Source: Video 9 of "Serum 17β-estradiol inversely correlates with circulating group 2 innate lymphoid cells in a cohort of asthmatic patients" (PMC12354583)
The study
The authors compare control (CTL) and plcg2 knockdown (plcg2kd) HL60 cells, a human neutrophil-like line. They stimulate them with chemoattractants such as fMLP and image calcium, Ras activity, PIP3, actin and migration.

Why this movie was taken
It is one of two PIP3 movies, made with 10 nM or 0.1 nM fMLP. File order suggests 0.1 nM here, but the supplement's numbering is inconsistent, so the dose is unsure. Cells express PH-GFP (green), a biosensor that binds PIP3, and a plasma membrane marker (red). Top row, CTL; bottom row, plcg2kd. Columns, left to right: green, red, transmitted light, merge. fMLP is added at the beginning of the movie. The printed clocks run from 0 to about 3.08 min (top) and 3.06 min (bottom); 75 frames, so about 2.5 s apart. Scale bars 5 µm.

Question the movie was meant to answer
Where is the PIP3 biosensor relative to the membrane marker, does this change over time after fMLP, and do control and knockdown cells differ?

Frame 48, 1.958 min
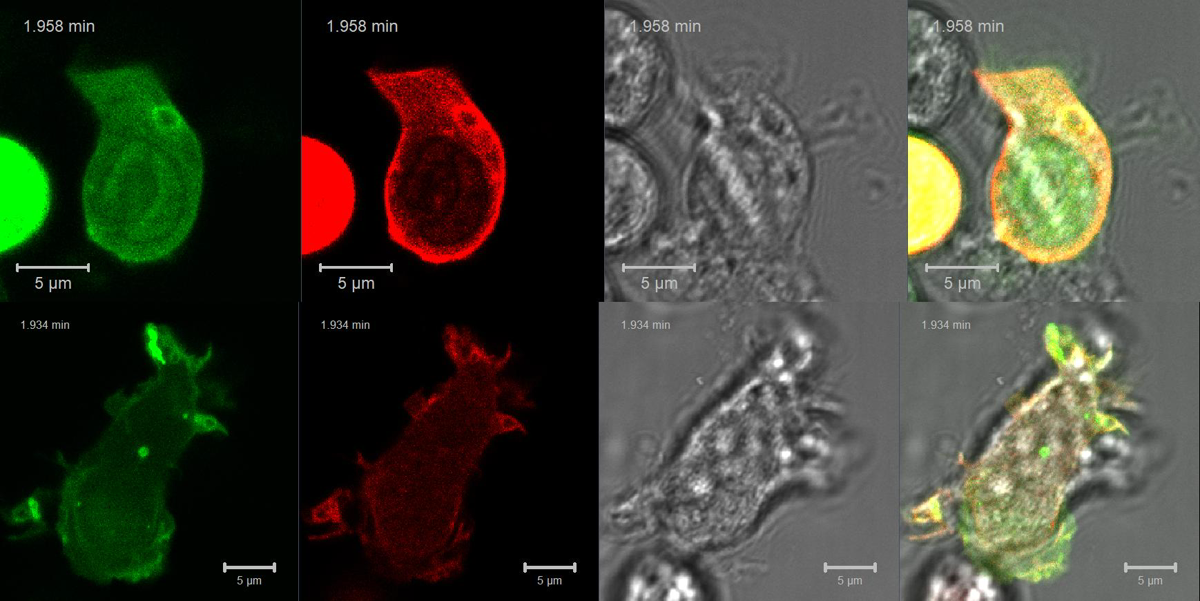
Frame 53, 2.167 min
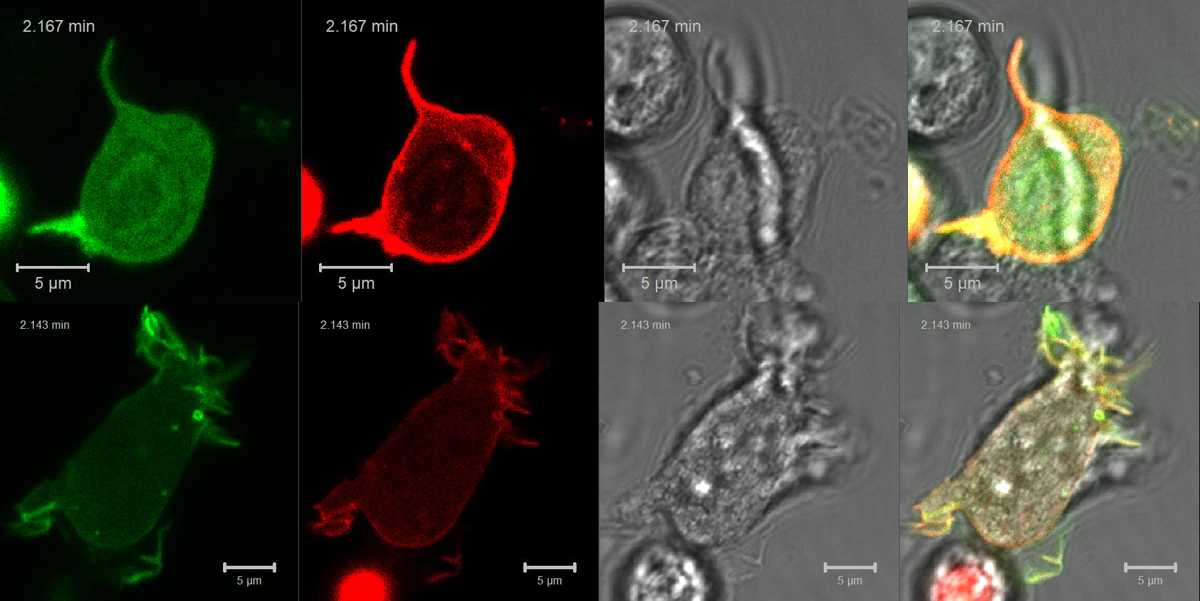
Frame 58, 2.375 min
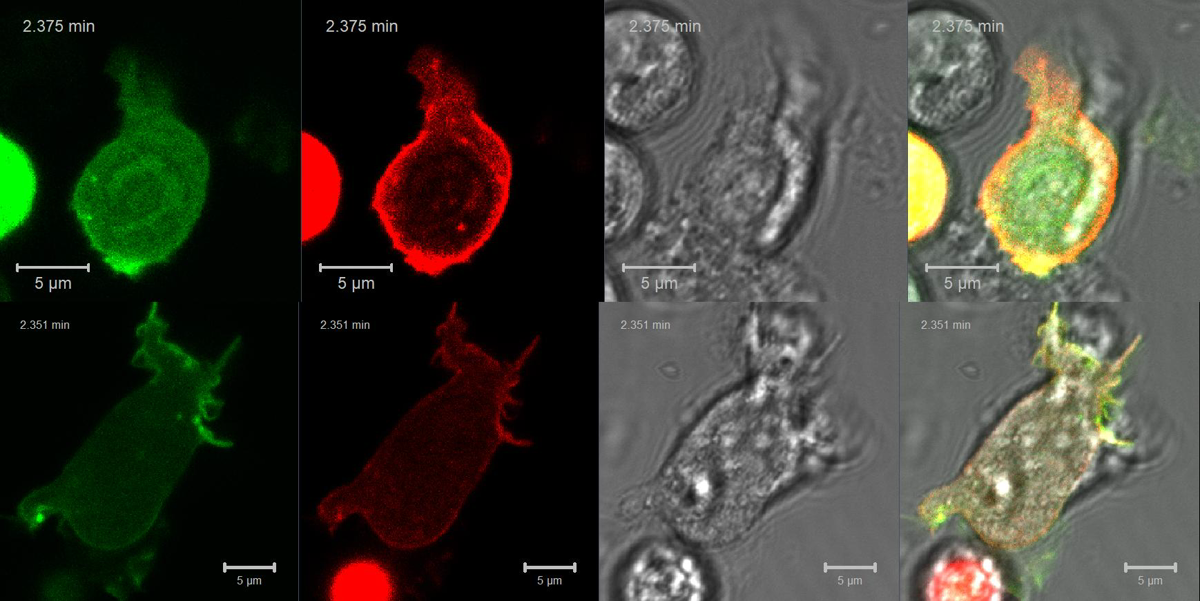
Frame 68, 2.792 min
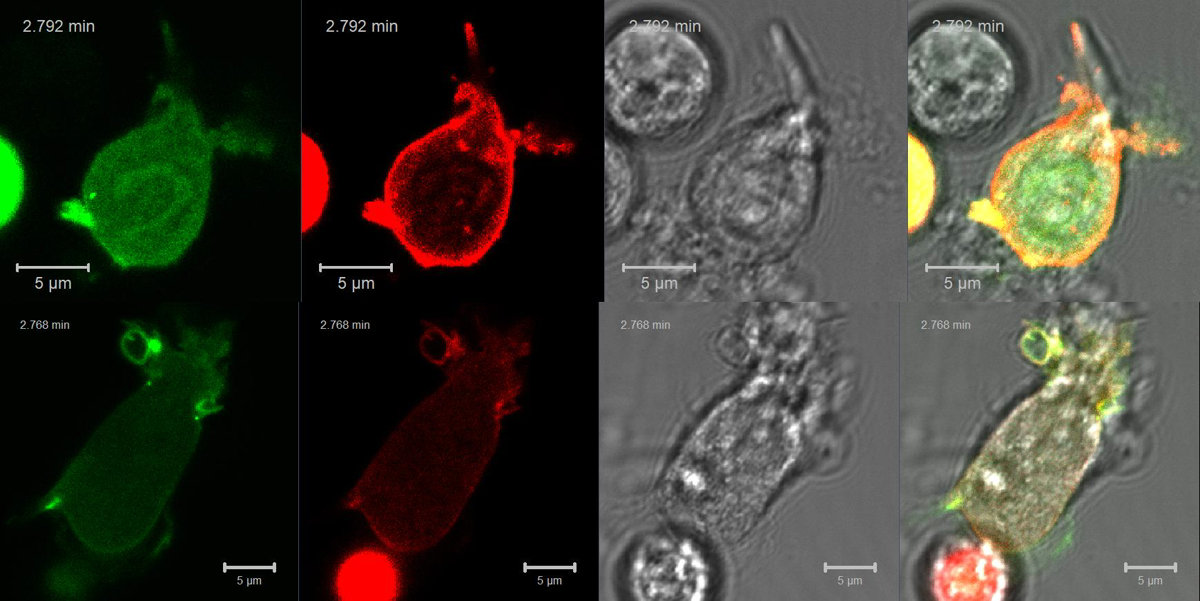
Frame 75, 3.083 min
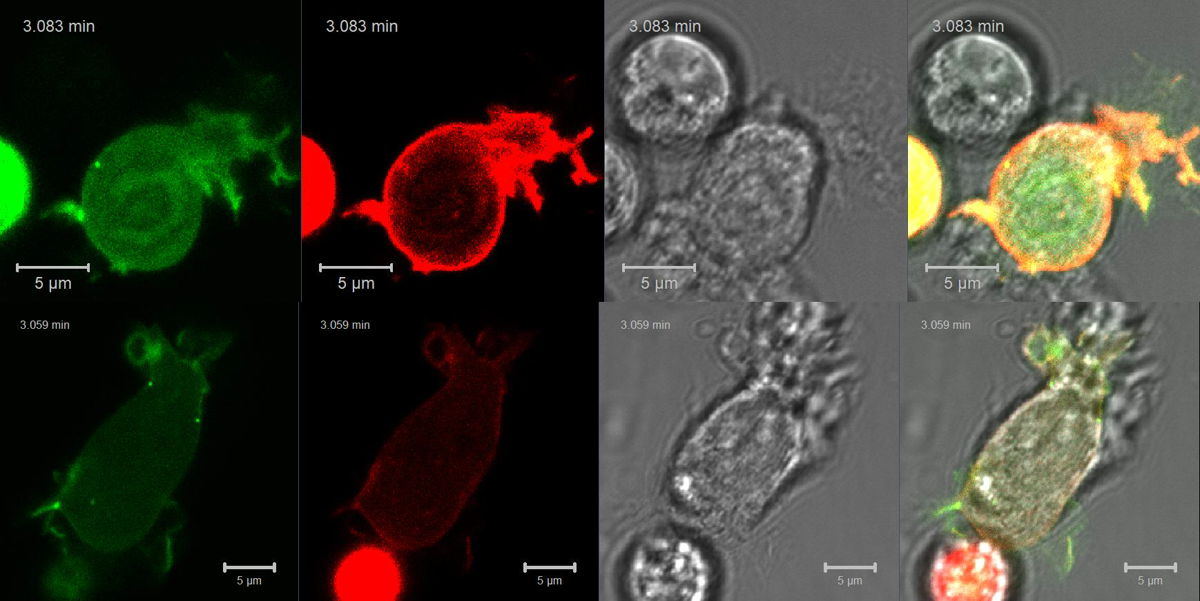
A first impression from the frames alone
PH-GFP-rich site switches off, moves along the edge and returns near its first position. Seen: a PH-GFP-rich spike grows from frame 49 and is absorbed by about frame 57 as an adjacent lower patch brightens. That patch fades from about frame 63, while a corner near the original spike becomes sensor-rich (frames 66-67) and grows a new spike. Each site wanes as the next rises, and the corner exists before its strong enrichment. Inference: sites may compete for a limited activator, or a refractory period may be followed by reuse of a marked location. Changes in membrane packing or section could mimic part of this.

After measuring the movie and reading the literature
One cell fires a protrusion twice near one place
In one neutrophil-like cell, a patch rich in a front-signal sensor made a spike and faded, a second patch about 4 µm away lit up, and about 25 seconds later the first place lit up again and grew a new spike; this happened once in one cell and resembles a pattern already described in crawling cells.

What could not be tested comes first. There is one return, in one cell, with no chance model, a saturated membrane marker and a single plane. The sequence is seen; its cause is not.

A crawling neutrophil makes protrusions where PIP3 is high. In this control cell, three bursts of the PIP3 sensor follow one another on the pole facing a round neighbour. A spike starts at frame 49, its excess sensor peaks at frame 52 and it is absorbed by frame 57, when a lower patch about 4 µm away lights up. That patch peaks at frames 60-61 and fades, and at frames 66-67 the old spike site lights up again and grows a second spike. Sensor on bright membrane at the corner goes from 2.65 to 1.1-1.4 to 2.63 times cytosol, while the right rim stays at 0.98-1.17 until frame 72. An equally saturated filopodium has a sensor level of about 1.0, so packing alone fails.

The first report needs four corrections. The site does not go fully off: its rim keeps 1.3-1.6 against 1.1 before the first spike. The patch also keeps a weak signal outside its burst. The return is to where spike 1 ended (0.2 µm in the image, 0.8 µm relative to the nucleus), not where it began (1.1 and 1.9 µm). And the sites do not trade signal: each declines about 10 s before the next rises and the total dips in between. The anticorrelation of -0.76 barely exceeds the best shifted value, -0.74, so it is no proof of competition.

Bursts that end by themselves and then allow another fit known biology. Van Haastert found that the third pseudopod tends to start where the first did, with memory lasting about 28 s, mostly in Dictyostelium. Here the sensor gap is about 25 s, but counted from the end of extension it is about 28-38 s, so the match is loose. Cooper's model and work on HL60 fronts give similar sequences. A cue from the neighbour, which moves away and back as spike 1 retracts, and chance reuse of a small active pole both remain open.

A remnant of the old spike does not explain the return: the membrane corner flattened at frames 60-61 before re-forming at frame 63. Shape led sensor in only 1 of 3 bursts.

The id supplied leads to an asthma paper. The true source, PMC12354650, says only that PH-GFP stays at protrusion sites of control cells at 0.1 nM. Figures S1 and S2 do not address it; the Figure 4 image was unavailable. None of four other movies repeats it, and only one is a fair test. What remains is one example of a known kind.

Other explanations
1. Neighbour or substrate cue, about 25%. For: both spikes point to the same neighbour, whose edge leaves (x 36 to 10 or less, f52-54) and returns by f56 (x 31) as spike 1 retracts; unlabelled textured material lies under the pole. Against: B does not face the neighbour, which moves only about 7 px (0.5 µm) at f57-67. 2. Chance reuse of a small active pole, about 25-30%, overlapping. Not rejected: 1 return among two places about 4 µm apart; van Haastert expects 50-60% left/right alternation without memory. 3. Direct competition for a limited activator, about 10%. For: r about -0.76. Against: 10 s gaps, dips in the total, weak frame-to-frame correlation, correlation barely beyond shifted data. 4. Packing or shape alone, below 5%: equally saturated filopodium and right rim have PH about 1.0. Saturation leaves part of the amplitude open. 5. Focal plane change, about 5-10%: nucleus ring and corner membrane stay in view while PH changes, but it is one plane.

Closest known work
Nearest: PMC7877599 (opened), van Haastert 2021: third pseudopod tends to start where the first did, memory high for about 28 s; neutrophils also in Table 1 (74% alternation against 50-60% without memory). Same: A-B-A order and place. Differs: many pseudopods, mostly Dictyostelium outlines, no PH-GFP; the kinetics I read are for Dictyostelium. Left as new: one PH-GFP example in an HL60 cell. PMC3310873 (opened), Cooper 2012: excitable cortex, global inhibition, local memory; model plus Dictyostelium. PMC10553818 (opened), Town & Weiner 2023: HL60, optogenetic PI3K, fronts switch between nearby stimuli, local feedback on Rac; PIP3 stays up there and stimuli are imposed. PMC10150694 (opened): HL60 front competition in forked channels; no site return in the passages read. Abstracts only: PMC8479871, PMC11079865 (curvature-pinned PIP3 waves), PMC12444860 (PI3K pulses on neutrophil phagosomes).

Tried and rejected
Green/red ratio kymograph: unusable, 3 px panel offset and red saturation. Nucleus tracking failed, redone. The idea that a lasting shape remnant keeps the position: tested with the red outline and contradicted, corner 0.07-0.08 um2 at f60-61. At red threshold 120 some frames gave broken outlines (values above 2.7 beside 0.05), so thresholds 40 and 80 are used. Rotation: polar correlation steps too noisy to sum, so positions are given in image and nucleus frames. Bleaching: cytosol falls only 93 to 83 over f47-75. Automatic kymographs of other cells: merged neighbours and segmentation jumps, qualitative only.

